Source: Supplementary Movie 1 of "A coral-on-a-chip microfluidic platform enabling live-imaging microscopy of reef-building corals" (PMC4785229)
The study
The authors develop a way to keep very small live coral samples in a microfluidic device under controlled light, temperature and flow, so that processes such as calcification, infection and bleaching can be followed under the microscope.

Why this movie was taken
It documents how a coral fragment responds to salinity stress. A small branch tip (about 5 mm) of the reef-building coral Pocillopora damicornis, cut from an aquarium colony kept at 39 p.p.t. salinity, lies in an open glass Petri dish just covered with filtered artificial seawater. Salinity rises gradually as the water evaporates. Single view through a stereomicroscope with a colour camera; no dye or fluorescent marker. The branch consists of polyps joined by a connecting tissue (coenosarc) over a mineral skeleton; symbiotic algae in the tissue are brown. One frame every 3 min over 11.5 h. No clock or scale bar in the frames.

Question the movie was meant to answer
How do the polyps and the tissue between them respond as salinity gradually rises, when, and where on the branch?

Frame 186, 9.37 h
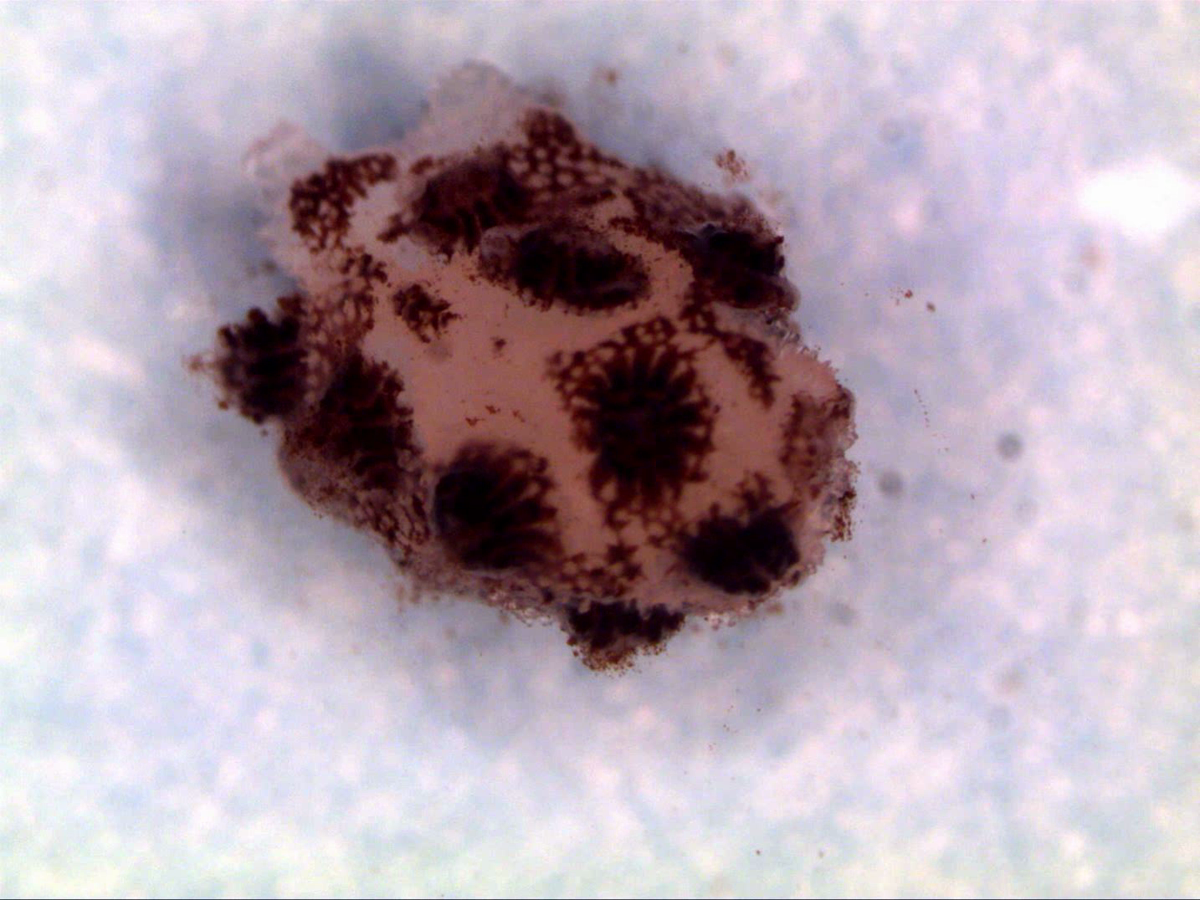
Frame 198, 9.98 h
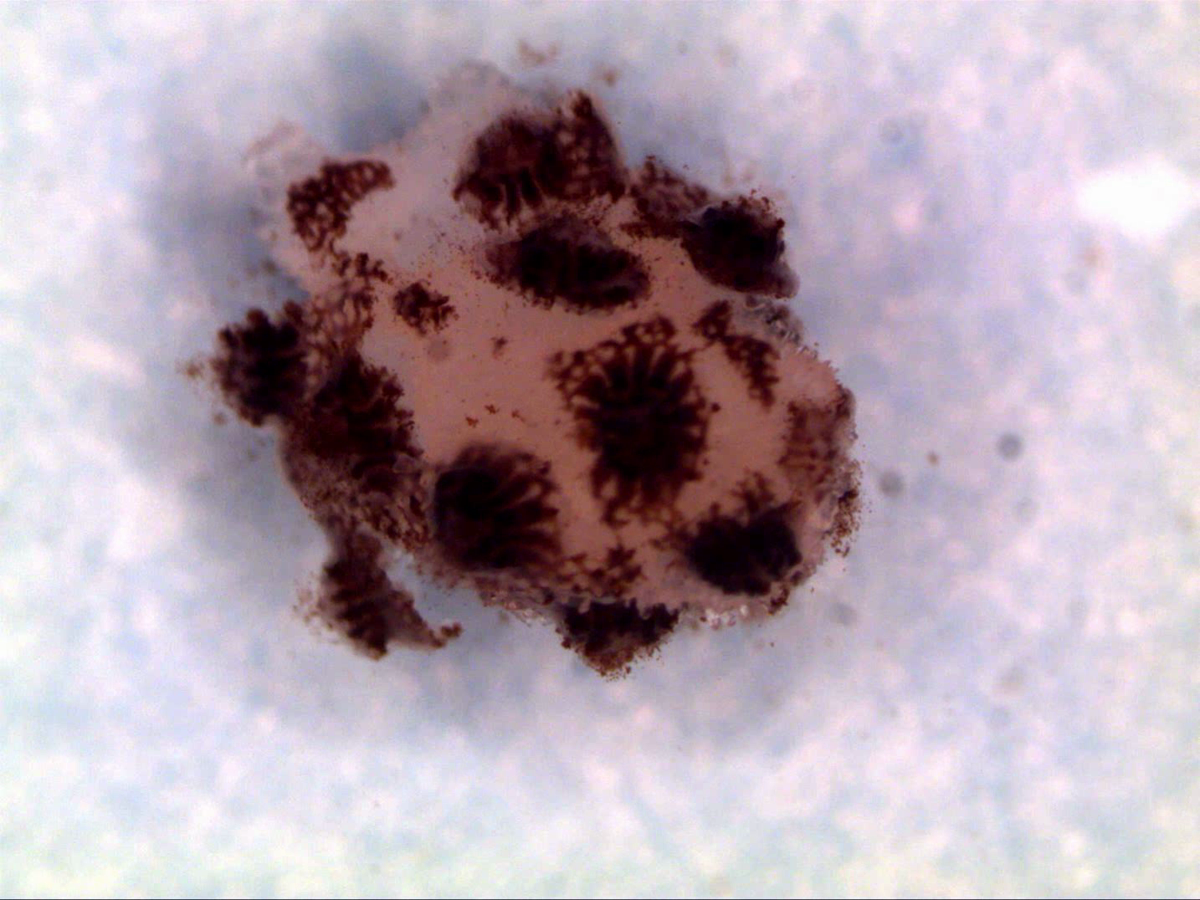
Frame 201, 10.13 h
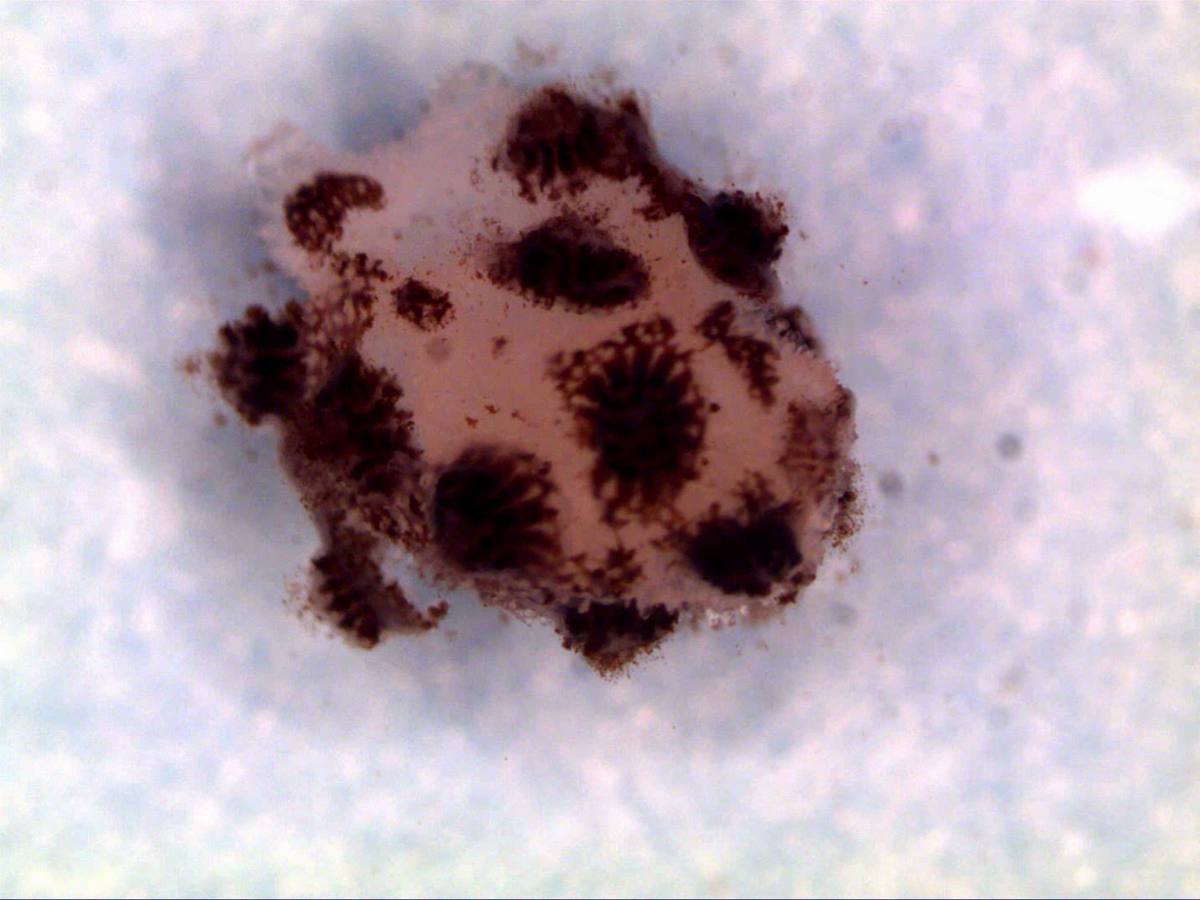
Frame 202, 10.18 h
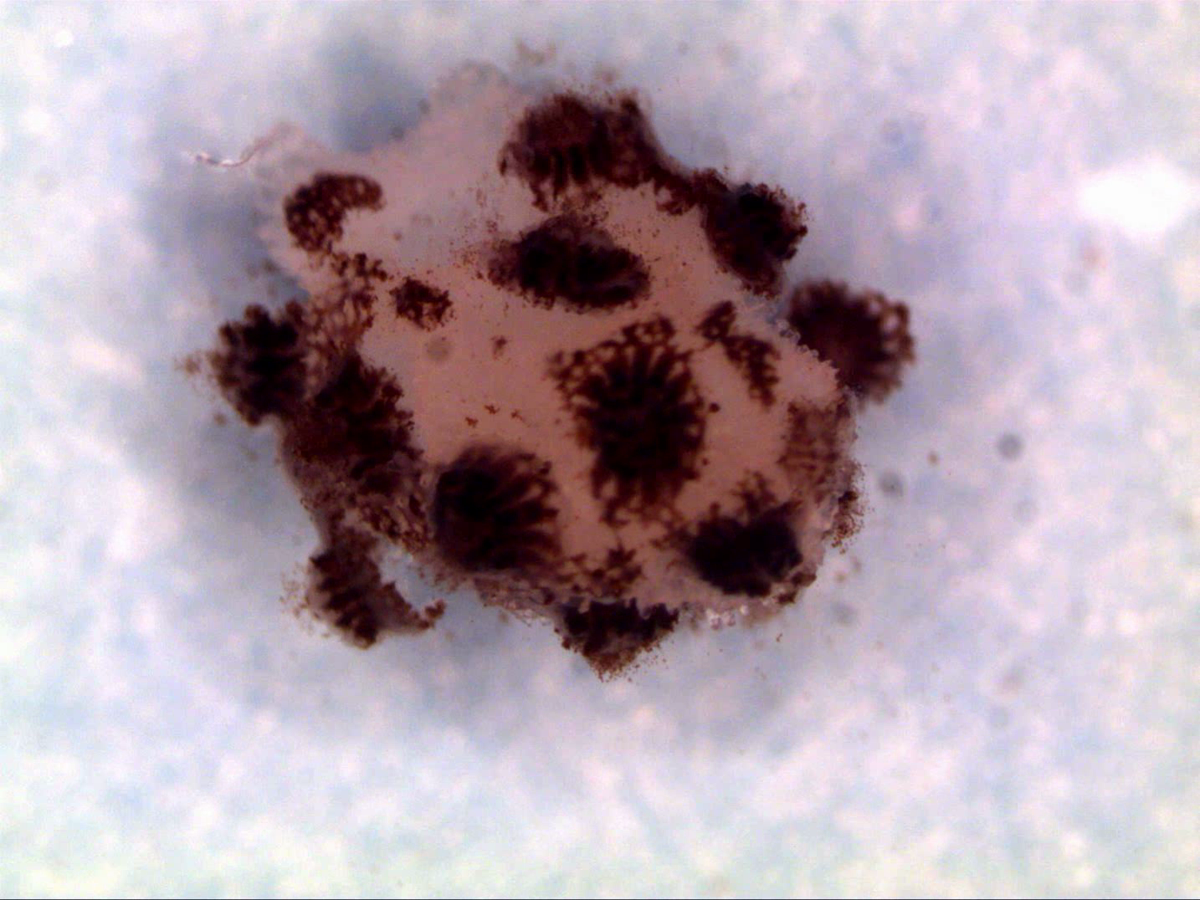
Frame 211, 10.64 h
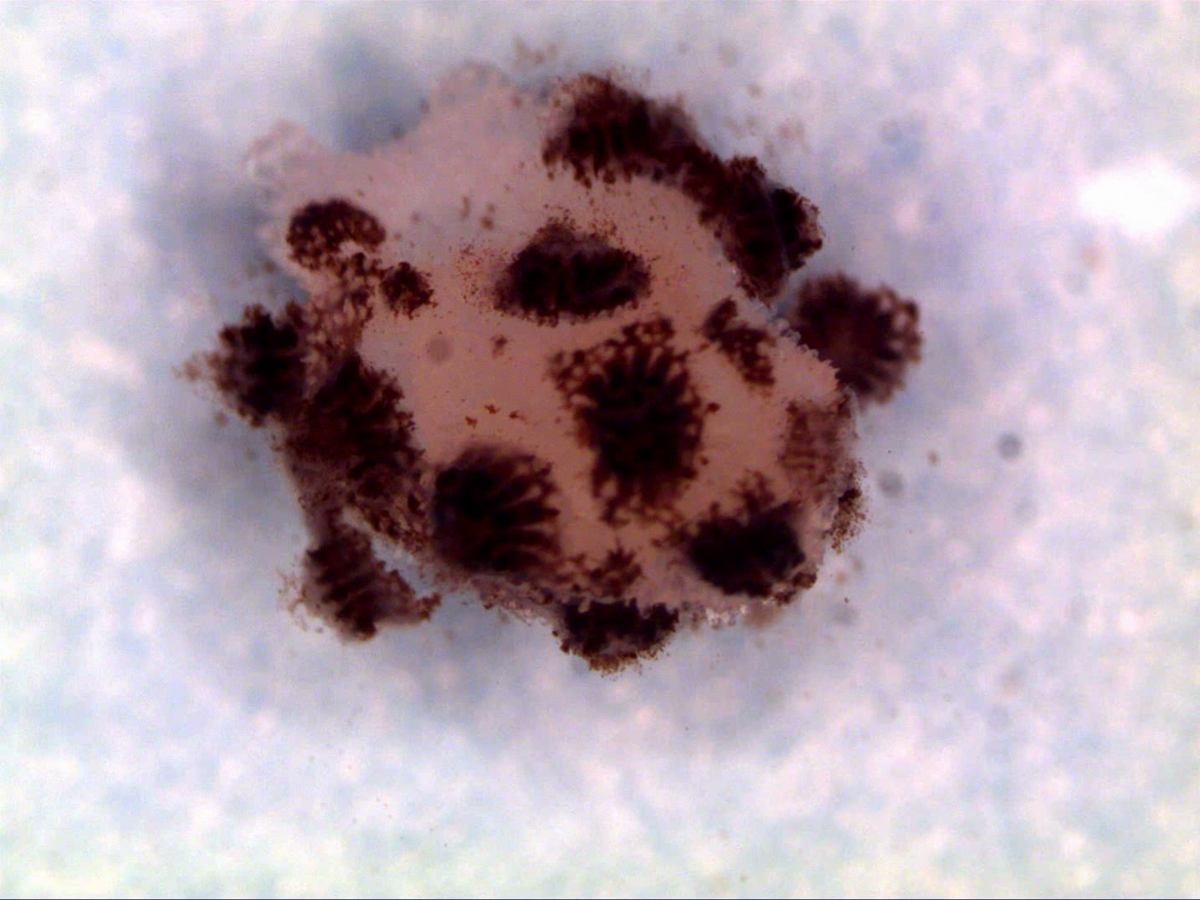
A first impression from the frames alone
Coenosarc fragments with no visible polyp compact and curl by themselves. Seen: the upper-lobe mesh becomes a smooth, thick arc by 10.13 h, and the fragment beside the face-on polyp keeps its shape until about 11.35 h, then curls to a crescent by 11.50 h. No polyp is visible in either. Inference: coenosarc holds its own tension, active or elastic, and curls when its last anchor fails. Consistent curling suggests unequal tension between the two tissue faces. Osmotic shrinkage or recoil are alternatives.

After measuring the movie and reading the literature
Polyp-free coral tissue scraps bend and tighten
On one salt-stressed coral tip, three leftover scraps of skin with no visible polyp changed shape (two bent, one rounded up), but the film cannot tell whether they pulled themselves together, sprang back, shrank with the salt, or simply came loose.

The decisive tests, such as myosin block, fixed tissue or a side view, cannot be made on this film, and several measurements went against a mechanical story. What remains is a modest observation on one branch.

As the coral tip loses its connecting tissue, three islands without any visible polyp remain. All three change shape; two bend and one rounds up. This is not drift or a splice: bare skeleton stays still while the islands move. No mouth or tentacle appears in them from the first frame, although the back of the upper lobe is hidden.

The first reader's timing needs correcting. The upper mesh still has holes at 10.13 h and folds to a cap at about 10.3-10.4 h. The fragment beside the face-on polyp was already parting from the tissue above near frames 190-194, and shortened from 121 to 98 px by frame 214. Its last change, at frames 225-228, is bend and swing at constant length.

Three checks weakened my first reading. A burst rule is passed cleanly by one of three islands, and a polyp-bearing region jumps too. Area loss of the mesh depends on the mask: 30% with moving polygons, but between +8% and -13% in a fixed window. The face-on polyp itself shrinks by 15%. Optical density cannot prove that tissue is conserved, because dark pixels clip and the total rises 13%.

Recoil of tissue stretched before it tears remains the best single reading, at about 45%. It fits the bursts in the mesh and the paper's account of stretching and thinning before severing. Loosened pieces lifting and tilting (30%) and salt-driven shrinkage (15%) are live rivals; image sharpness did not separate lift-off from compaction. The tension, its source and the anchors are inferred, not seen. Unequal tension between tissue faces is unsupported: the two bends open in different directions in the image plane and the third island does not curl.

The paper prints the islands before and after in Fig. 2b but does not discuss them in the passages read, and the supplement does not show them. The nearest general behaviour is cut Hydra tissue folding into spheroids. Papers on coral bail-out and infection describe coenosarc tearing or degrading. What is left as new is a description: three polyp-free scraps on one branch reshape, with cause unknown. The other movie opened has no such islands.

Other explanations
(a) Lift-off, tilt and drift of loosened pieces. For: no side view; the last fragment change is bend and swing at constant span; normalised sharpness falls in the mesh (0.0032 to 0.0023) and fragment (0.0065 to 0.0053). Against: the static face-on polyp loses sharpness similarly (0.0025 to 0.0019), so sharpness does not separate them. About 30%.
(b) Osmotic shrinkage alone. For: it is general, the polyp shrinks 15% too; salinity reaches 56 p.p.t.. Against: it does not give bursts or bends by itself. About 15% as main cause, likely as contributor.
(c) Hidden polyp. Nothing seen in 3 of 3 islands, but the back of the lobe is out of view. About 5-10%.
(d) Tissue loss. Some is possible: fragment area -8% in the last three frames, and debris is shed elsewhere. Not excluded by optical density. About 5% as main cause.
(e) Common jolt at frames 206-207. Mesh and small island pass the rule there and the upper polyp region passes at 207; the fragment does not. My triple-overlap test had zero events and is uninformative. Not claimed.
(f) Drift, splice or exposure: excluded for the shape changes.

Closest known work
PMC4785229 (source, opened at passages): same film; reports coenosarc stretching, thinning and severing, and prints the islands before and after. Left over: description of how three polyp-free scraps change shape.
PMC11925399 (opened): nearest general behaviour. Excised Hydra tissue folds and seals into spheroids within a couple of hours, with actomyosin imaged. Different animal, clean cut, cause tested; here none is.
PMC9723675 (opened): coenosarc tearing, lysis and polyp separation in P. damicornis under Vibrio; no scrap mechanics in passages read.
PMC6462045 (opened): lesions start in coenosarc around polyps.
PMC5580424 (opened): thermal bail-out, polyps withdraw from coenosarc, late detachment in sheets.
PMC8466926, PMC10433994 (opened): coenosarc retraction or degradation in bail-out.
PMC13215181 (opened): tissue-edge retraction over weeks.
Coral tissue-ball work is a memory lead not found by search.

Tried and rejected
Withdrawn after a check: 'tissue amount conserved' (depends on mask, illumination and clipping); 'moves in jerks' as a general statement (clear in 1 of 3); '-30% area' as a firm number (polygon switch at 206). Fixed polygons in a check clipped moving islands. Shared jolt not claimed. Sharpness could not separate lift-off from compaction. Consistent curling and unequal face tension not supported. Searches found no paper on coenosarc scraps curling; this is a limited search of open titles and abstracts.

